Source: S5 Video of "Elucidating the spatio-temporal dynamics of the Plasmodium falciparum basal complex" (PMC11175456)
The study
The authors examine the basal complex, a ring structure used in cell division by the malaria parasite Plasmodium falciparum. In its asexual stage inside red blood cells, one mother cell (schizont) makes 16-36 daughter cells (merozoites). They use live and expansion microscopy, genetics and drugs.

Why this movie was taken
It is the vehicle control for a test of cytochalasin D, which disrupts actin filaments. Parasites got the matching volume of DMSO, without drug, for 4 hours before imaging and during it. Green is PfCINCH-mNeonGreen, a basal complex protein; magenta is PfIMC1c-mCherry, a protein of the inner membrane complex, the double membrane structure under the daughter cells' plasma membrane. Single panel, 3D rendering of confocal (Airyscan) z-stacks, stated as one stack every 20 min for 13 h, shown at 0.5 s per time point. The printed clock appears to show only minutes and seconds, so hours may be missing and total elapsed time cannot be read from it. Scale bar 1 µm.

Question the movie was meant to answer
How do the shape, size and arrangement of the two markers change over time in a parasite given vehicle only?

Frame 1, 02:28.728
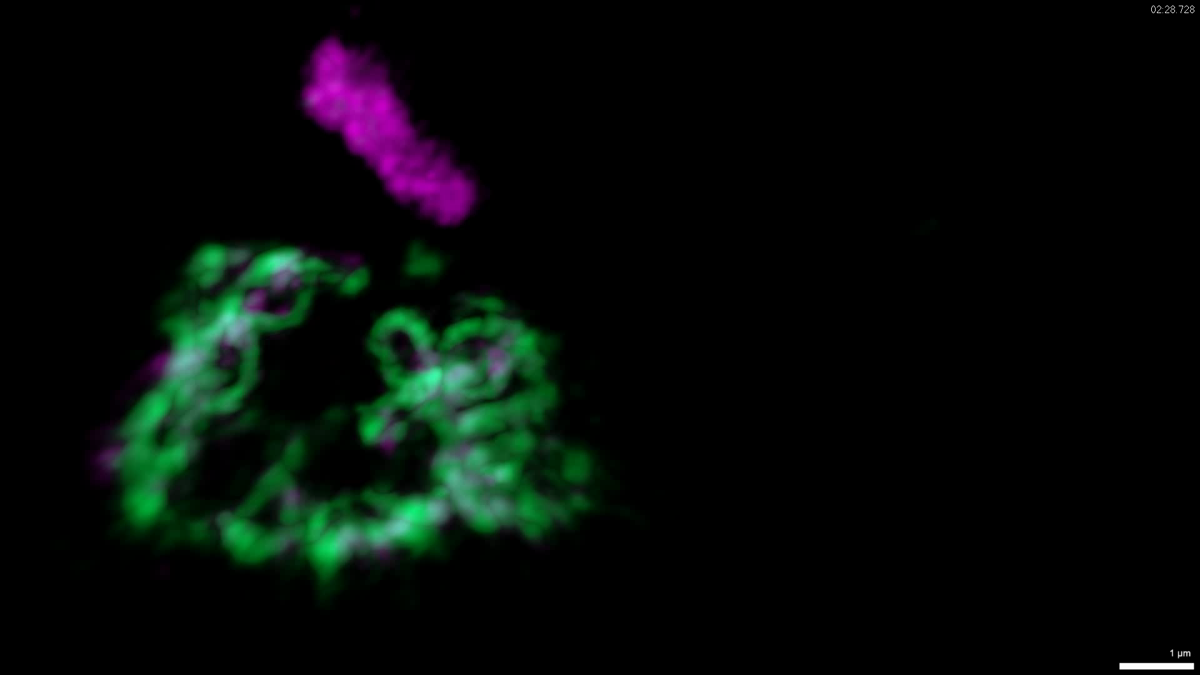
This schizont is partway through segmentation, carving many merozoites out of one shared cytoplasm inside its red blood cell. Each forming merozoite is built from its apical end. The inner membrane complex (IMC), whose alveolin PfIMC1c is labelled here, grows under the plasma membrane, and the basal complex, reported by PfCINCH, rides as a ring on its leading edge. From other work, these rings first expand, then contract while moving away from the apical end, and the daughters finally separate from a residual body. Whether parasite actin filaments drive any of this is what cytochalasin D tests; this vehicle-treated cell shows the baseline.

The basal complexes are already open rings, mostly about 0.8–1.2 µm across where they can be outlined. That is close to the widest mean diameter reported in fixed parasites, 0.96 µm (PMC10317984), so this cell is probably near full ring expansion, although one frame can't show whether the rings are still growing. Many crowd around the periphery and overlap, so I can't count them. IMC1c is weak and lies within or against the rings. This need not mean short IMC: in P. berghei ookinetes and sporozoites IMC1c joins the pellicle after it has formed (PMC4200347), so IMC may be present but still poor in IMC1c.

The strong IMC1c-channel rod, about 3 µm long, lacks CINCH and lies outside the ring cluster. It may be a neighbouring parasite, possibly an early gametocyte, or autofluorescent material.

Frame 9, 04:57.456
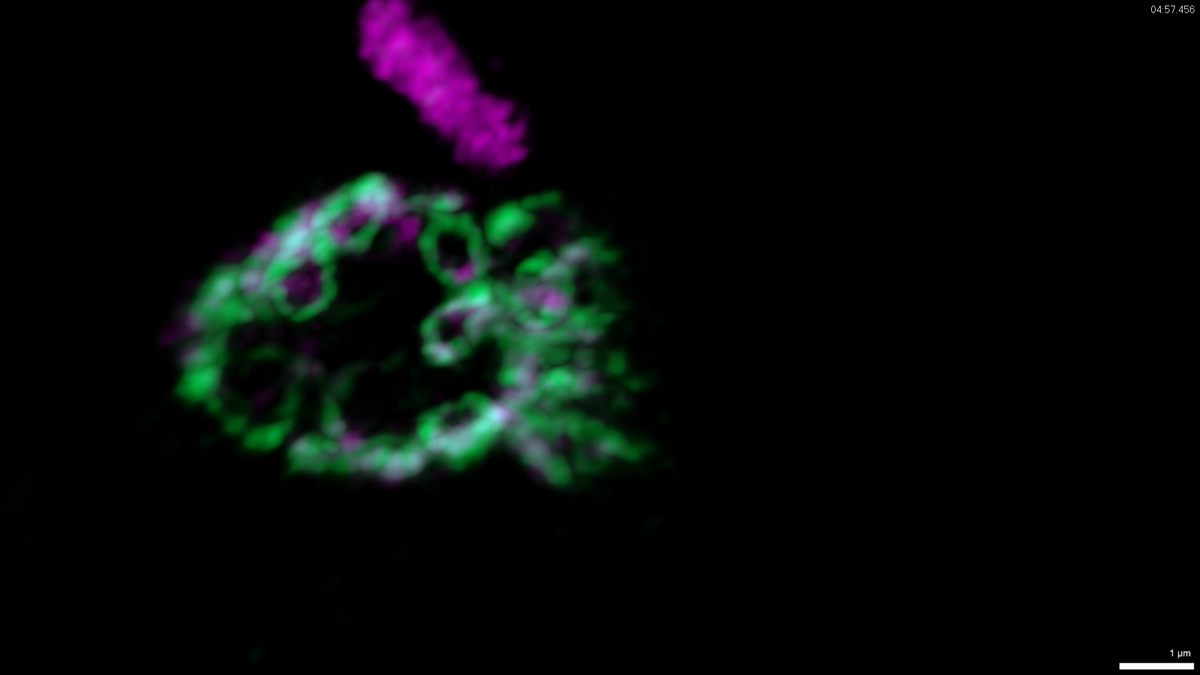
The schizont is still in the open-ring phase of segmentation: its basal complexes have been rearranged, but they haven't clearly constricted. The clearest PfCINCH rings remain closed loops about 0.8–1 µm across, and fainter, wider outlines persist deeper in the group, so I see no consistent change in diameter. Rings that crowded the parasite's edge now stand apart more clearly around a CINCH-free interior, probably the shared cytoplasm with its nuclei and food vacuole. Some of this could be the cell turning, which changes which rings are seen face-on.

IMC1c is brighter over the rings, by about half, while PfCINCH and the rod are nearly unchanged. So the daughters are probably loading IMC1c onto the IMC behind each basal complex. Whether the IMC is also getting longer can't be told, because IMC1c hardly extends beyond the rings.

The CINCH-negative rod keeps its thickness and orientation while shifting with the field, so it takes no visible part in segmentation.

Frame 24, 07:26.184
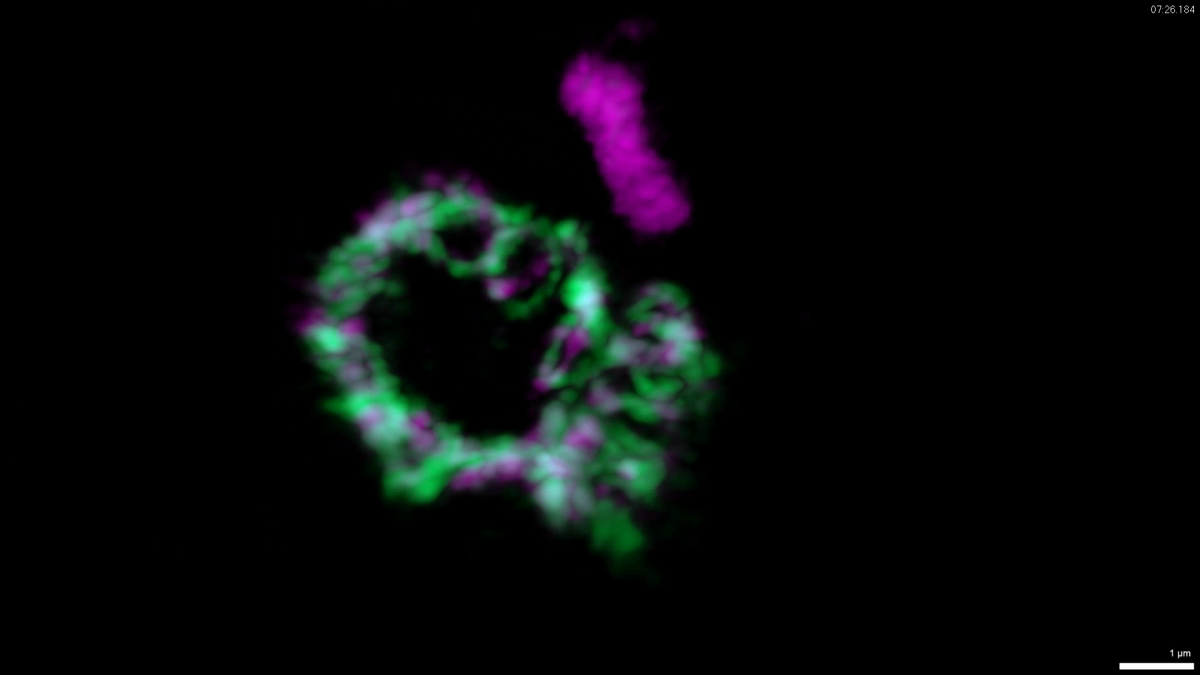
The schizont is still segmenting with its basal complexes open. The clearest PfCINCH rings beneath the upper margin remain about 0.8–1.2 µm across, so constriction is not evident. Most now appear edge-on in a tight shell around a rounder CINCH-poor interior, with a second cluster to one side. Because the basal complex marks the growing end of each merozoite, this layout fits daughters budding outward around shared cytoplasm, which probably still holds nuclei and the food vacuole.

IMC1c keeps accumulating over the rings while the rod's brightness stays level, and it forms more distinct patches on the outer face of the shell. That is where IMC should lie if apical ends face outward and rings face inward. It still reaches no further out than PfCINCH overall, so this is better read as IMC1c loading than as IMC elongation.

The rendering's viewpoint and scale drift while the clock stands still, so the apparent rearrangement, the smaller outline and the rod's tilt can't be attributed to movement by the parasite.

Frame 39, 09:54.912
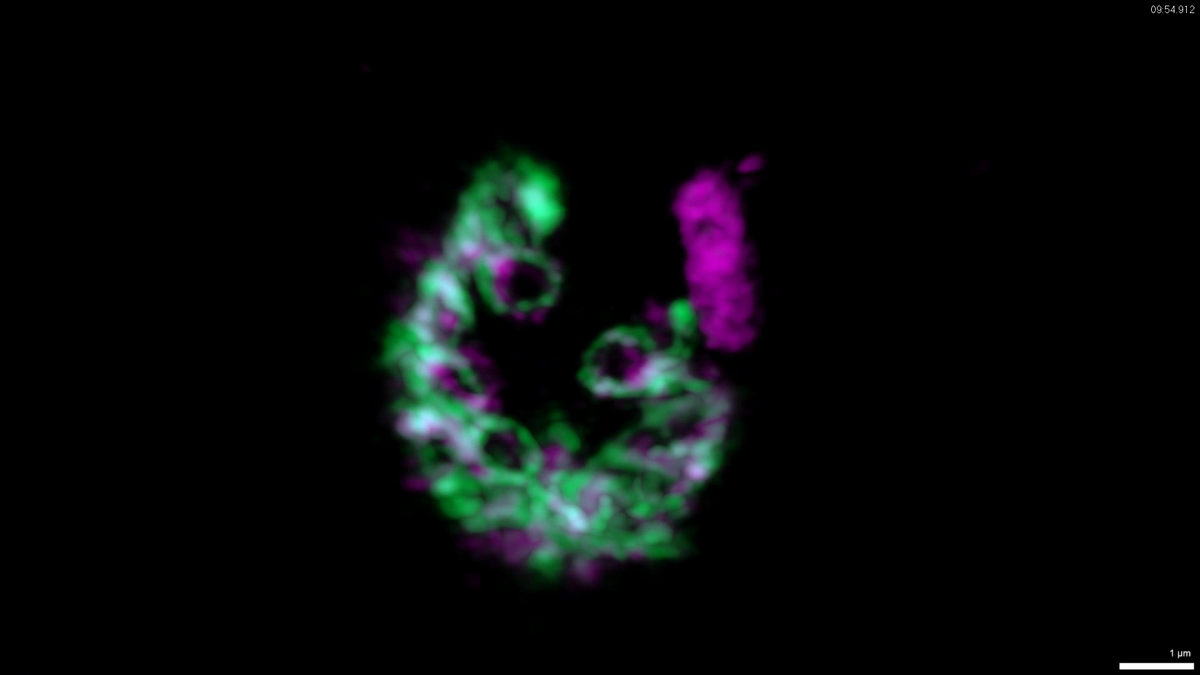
The schizont has rearranged its daughters without closing them off: its basal complexes are still wide open, so segmentation remains before final constriction. The most clearly outlined PfCINCH loops are about 0.8–1.1 µm across, as before, with no small, bright rings of the kind constriction should produce.

The nearly closed shell is now a cup, open on one side, and two rings lie almost face-on beside the CINCH-poor interior. This step is probably mostly real movement, because the viewpoint had almost settled beforehand and the rod kept nearly the same orientation and size while the ring group changed around it. The schizont may have turned inside its red blood cell, or daughters may have shifted around the shared cytoplasm; individual rings can't be matched to tell which. The rings stay clustered, so the gap is no evidence of egress.

IMC1c fills part of several rings, as expected when looking along a merozoite into its IMC. Some also lies on the interior side, which weakens my earlier uniformly apical-outward layout.

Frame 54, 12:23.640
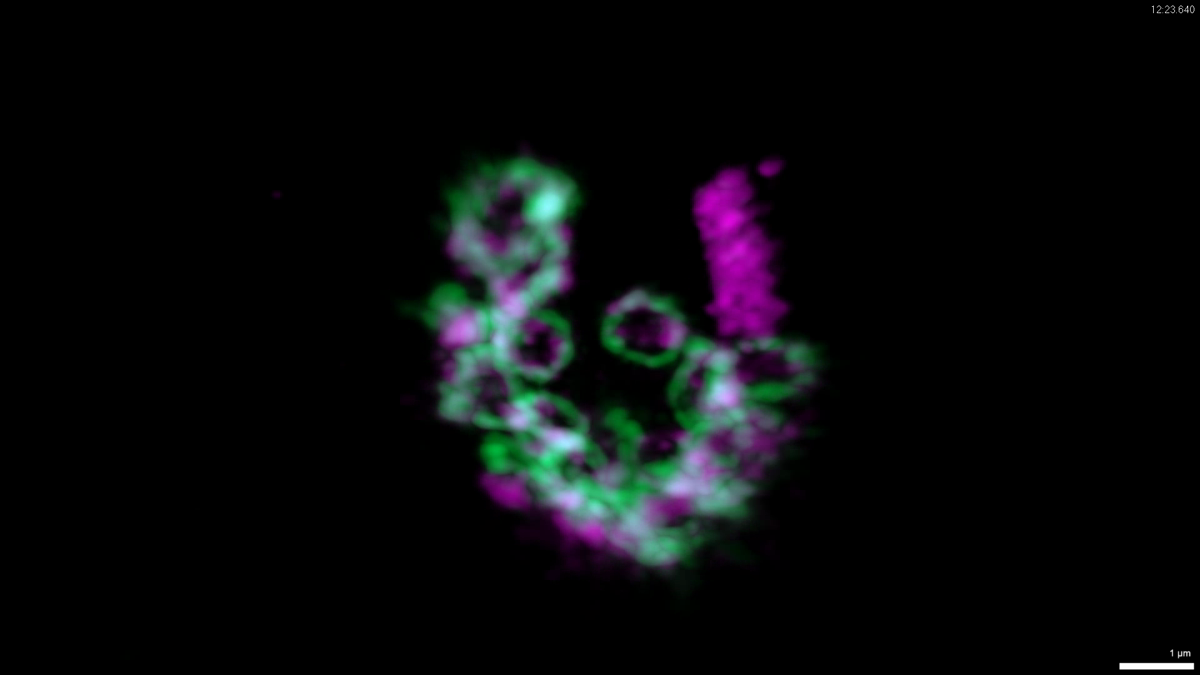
The schizont keeps its basal complexes open while its daughters become easier to tell apart, so it still appears to be before final constriction. The best-outlined PfCINCH loops measure about 0.8–1.1 µm, as before. The dense band of rings has loosened into more separate units: one loop stands alone in the cup's opening, and others are distinct on both flanks. The change comes in a single time step, with the viewpoint nearly steady and the rod barely altered, so the parasite itself probably shifted or turned between stacks. I can't follow any ring across that step.

IMC1c now accounts for more of the signal in the ring cluster, tracing parts of several loops and forming stronger patches on the cup's outer margin. PfCINCH has not faded over this step and the rod is no brighter to speak of, so the change is mostly real IMC1c accumulation. The daughters are still adding this alveolin to their IMC, on the side expected for outward-facing apical ends, which partly restores the layout I had doubted. IMC1c now extends just beyond the rings, too little to show that the sheets have lengthened.

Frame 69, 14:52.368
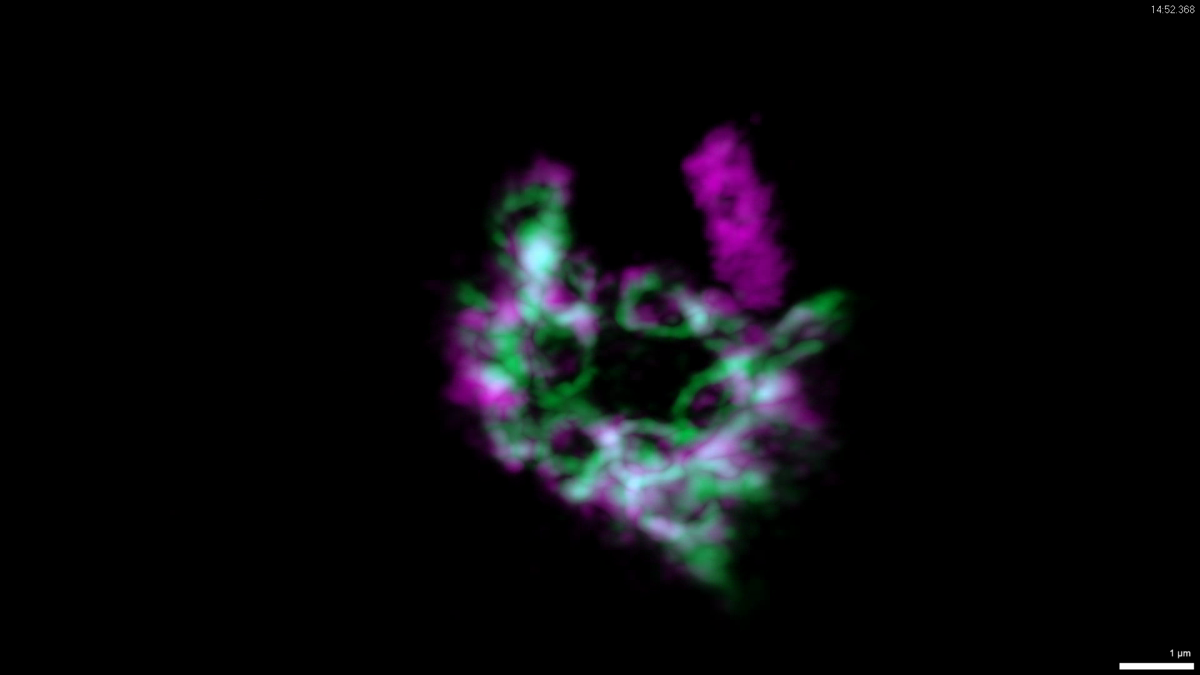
The schizont now looks like a rosette, with daughters arranged around a common centre and their basal complexes still open. PfCINCH rings surround a dark interior a little over 1 µm across, probably the remaining shared cytoplasm, and several face or border it. The clearest loops span roughly 0.7–1.2 µm. The smaller ones may simply be tilted, so there is still no convincing constriction.

IMC1c is now stronger on the outer flanks, especially on one side, with PfCINCH nearer the centre. That strengthens the apical-outward layout: IMC sheets would extend from the parasite's surface inward to the rings at their growing ends. The daughters continue to gain IMC1c, but it reaches only about 0.2–0.3 µm beyond the rings, and a more side-on view of the same daughters would also separate the markers, so elongation isn't shown.

The rearrangement occurs in one time step while the rod changes little, so the parasite probably turned or its daughters shifted. The ring in the cup's opening now adjoins neighbours, so its earlier isolation shouldn't be read as a daughter detaching.

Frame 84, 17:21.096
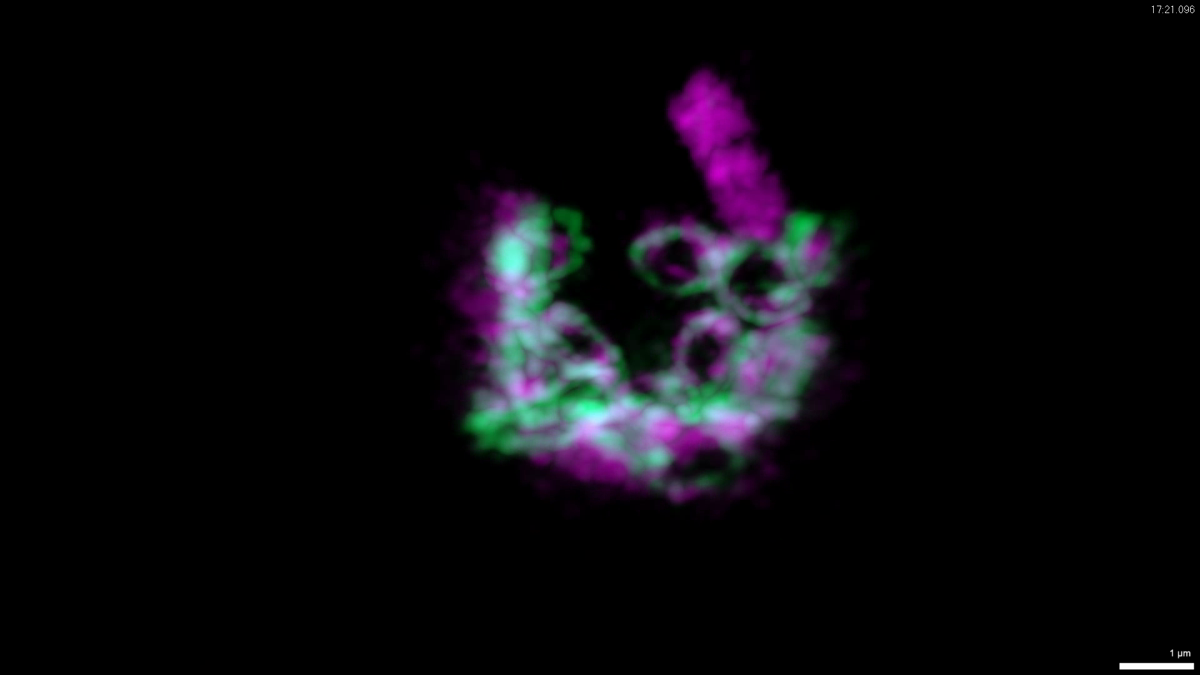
The schizont keeps its basal complexes open while its IMC appears to be organised as a sleeve around each daughter. Three rings beside the central space are nearly face-on, about 0.8–1.2 µm across, so constriction still isn't evident. IMC1c now follows much of their rims together with PfCINCH, leaving mostly dark centres. That is the pattern expected when looking down a hollow IMC lining the merozoite membrane, with its growing edge held at the basal complex. More IMC1c has probably been added there, since PfCINCH has barely faded, though a straighter view down each daughter would also make the two signals match more closely.

IMC1c also forms a broad fringe along the outer flank and base of the group, continuing to support outward-facing apical ends. The rosette has reopened into a cup within one time step while the rod changed only modestly, so the parasite probably turned or its daughters shifted. The enclosed centre in my last note was therefore not a lasting arrangement.

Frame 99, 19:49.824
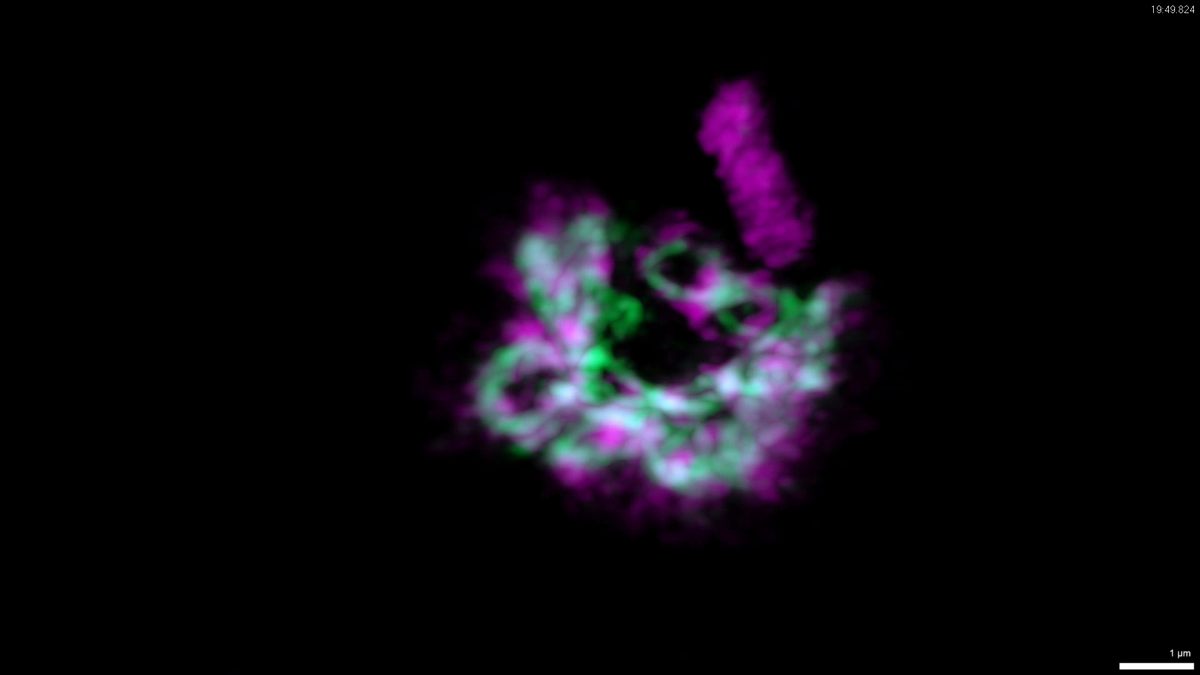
The schizont holds its daughters in a nearly closed rosette again, and its basal complexes are still open. One ring now seen almost face-on at the outer flank spans about 1.3 µm, with a thick rim carrying both PfCINCH and IMC1c. Two others beside the central space measure about 0.7–1.0 µm, probably because they are tilted. This spread gives no sign of coordinated constriction. The wide ring may have been edge-on before, so it is no evidence of expansion either.

IMC1c now forms a diffuse fringe around most of the outer margin, while the PfCINCH-rich, IMC1c-poor patches border the interior. That is the best support yet for apical ends facing outward and basal complexes facing the shared cytoplasm. A compact PfCINCH patch there, about 0.5 µm across, could be a tilted or narrowing ring, but one patch can't show constriction.

The rearrangement again happens in one time step while the rod barely changes, so the parasite probably turned or its daughters shifted.

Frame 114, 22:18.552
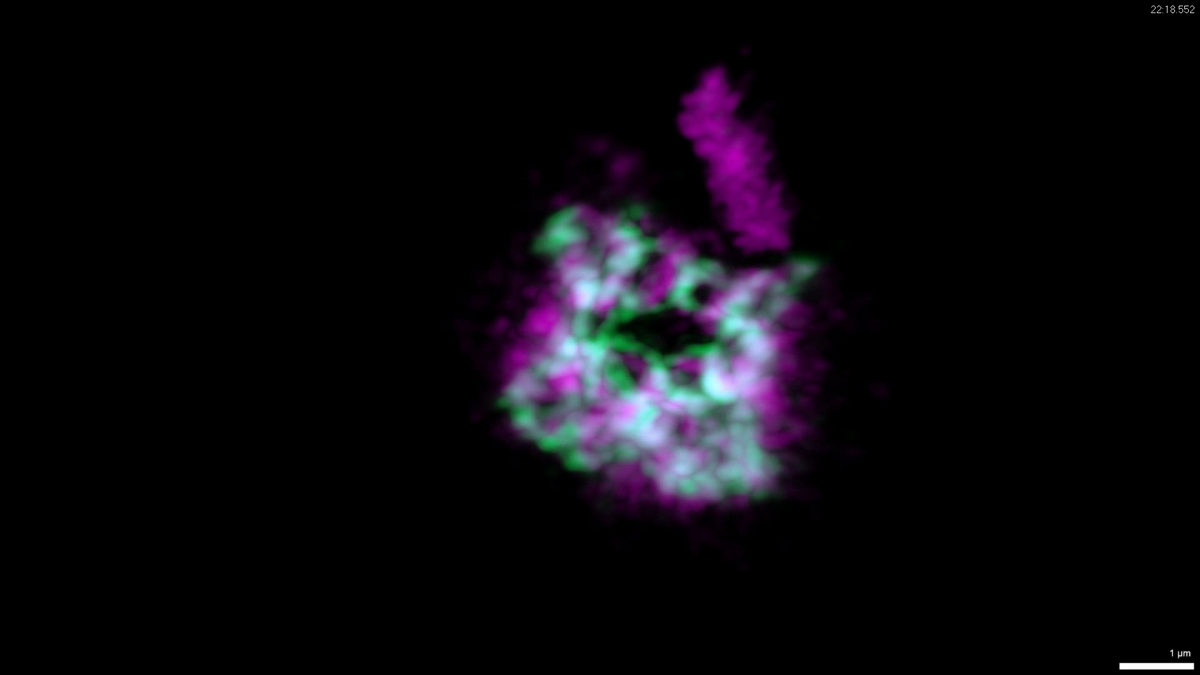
The schizont has probably turned again, and its daughters now enclose only a narrow view of the shared cytoplasm. The dark interior has gone from about 1.5 µm across to a slit roughly 1.3 by 0.6 µm. The ring cluster is narrower, about 3.5 instead of 4.4 µm, but slightly taller, and the area covered by PfCINCH is only about 5% smaller, so a changed viewing direction explains this better than daughters drawing together.

Several loops bordering this space are small, about 0.6–0.8 µm across, which could be early constriction. However, a broader loop of about 1 µm persists on the outer flank, and tilt could foreshorten the small ones, so constriction isn't established.

PfCINCH with little IMC1c lines the slit, while IMC1c fringes both outer flanks. This repeats the layout of basal ends inward and apical ends outward, now from another arrangement of daughters. The wide face-on ring can't be matched to any current loop. The whole change falls in one time step with the rod nearly unchanged.

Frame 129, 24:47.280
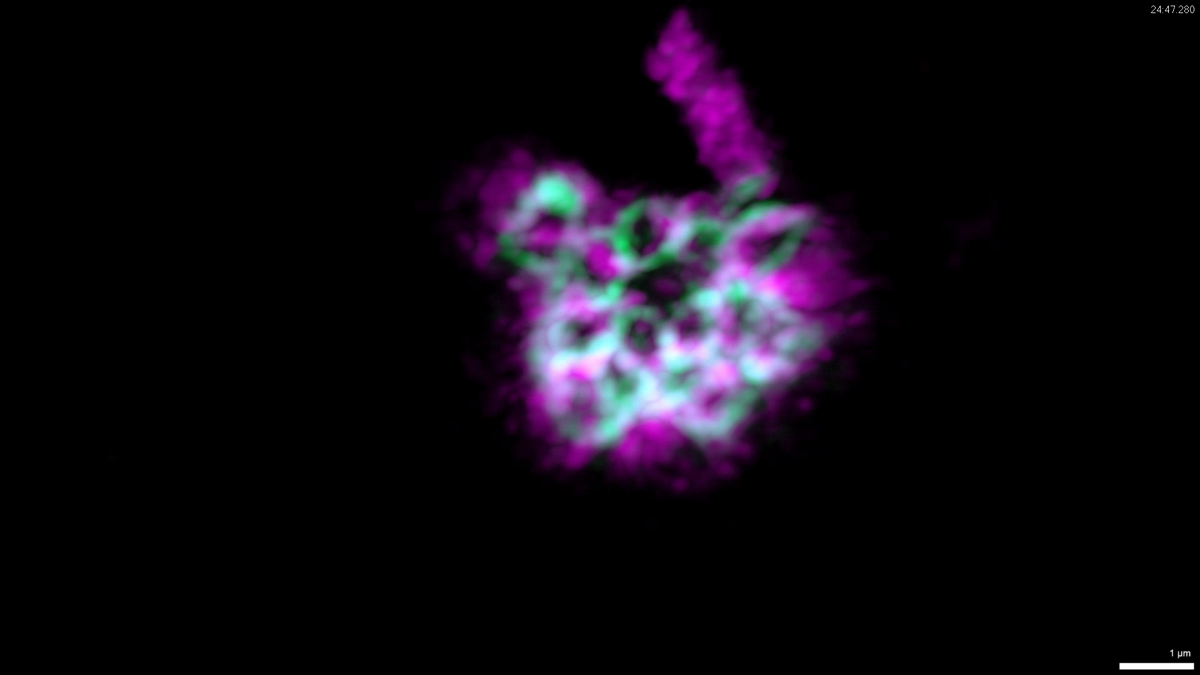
The schizont takes on much more IMC1c along its daughters, while narrowing of its basal complexes remains unproven. IMC1c now forms broad caps beyond the PfCINCH loops on one flank, at the base and around an outlying daughter at the upper corner, where before it made a thinner fringe. PfCINCH and the rod both look somewhat brighter at this time point, but IMC1c rises far more than either, so most of the gain is in the daughters. Caps are expected where each ring lies further from the apical end with IMC behind it, although late loading of IMC1c into existing sheets, or a more side-on view, would also expose them.

The rings are more separately outlined. Several near the centre measure about 0.6–0.8 µm, but an oblique loop about 1.1 µm long persists on the flank, so any constriction is not uniform. The central dark space is smaller still, roughly 0.9 by 0.6 µm, and partly crossed by ring edges, compatible with shrinking shared cytoplasm or another turn. A PfCINCH loop now meets the rod's end, probably by overlap in projection.

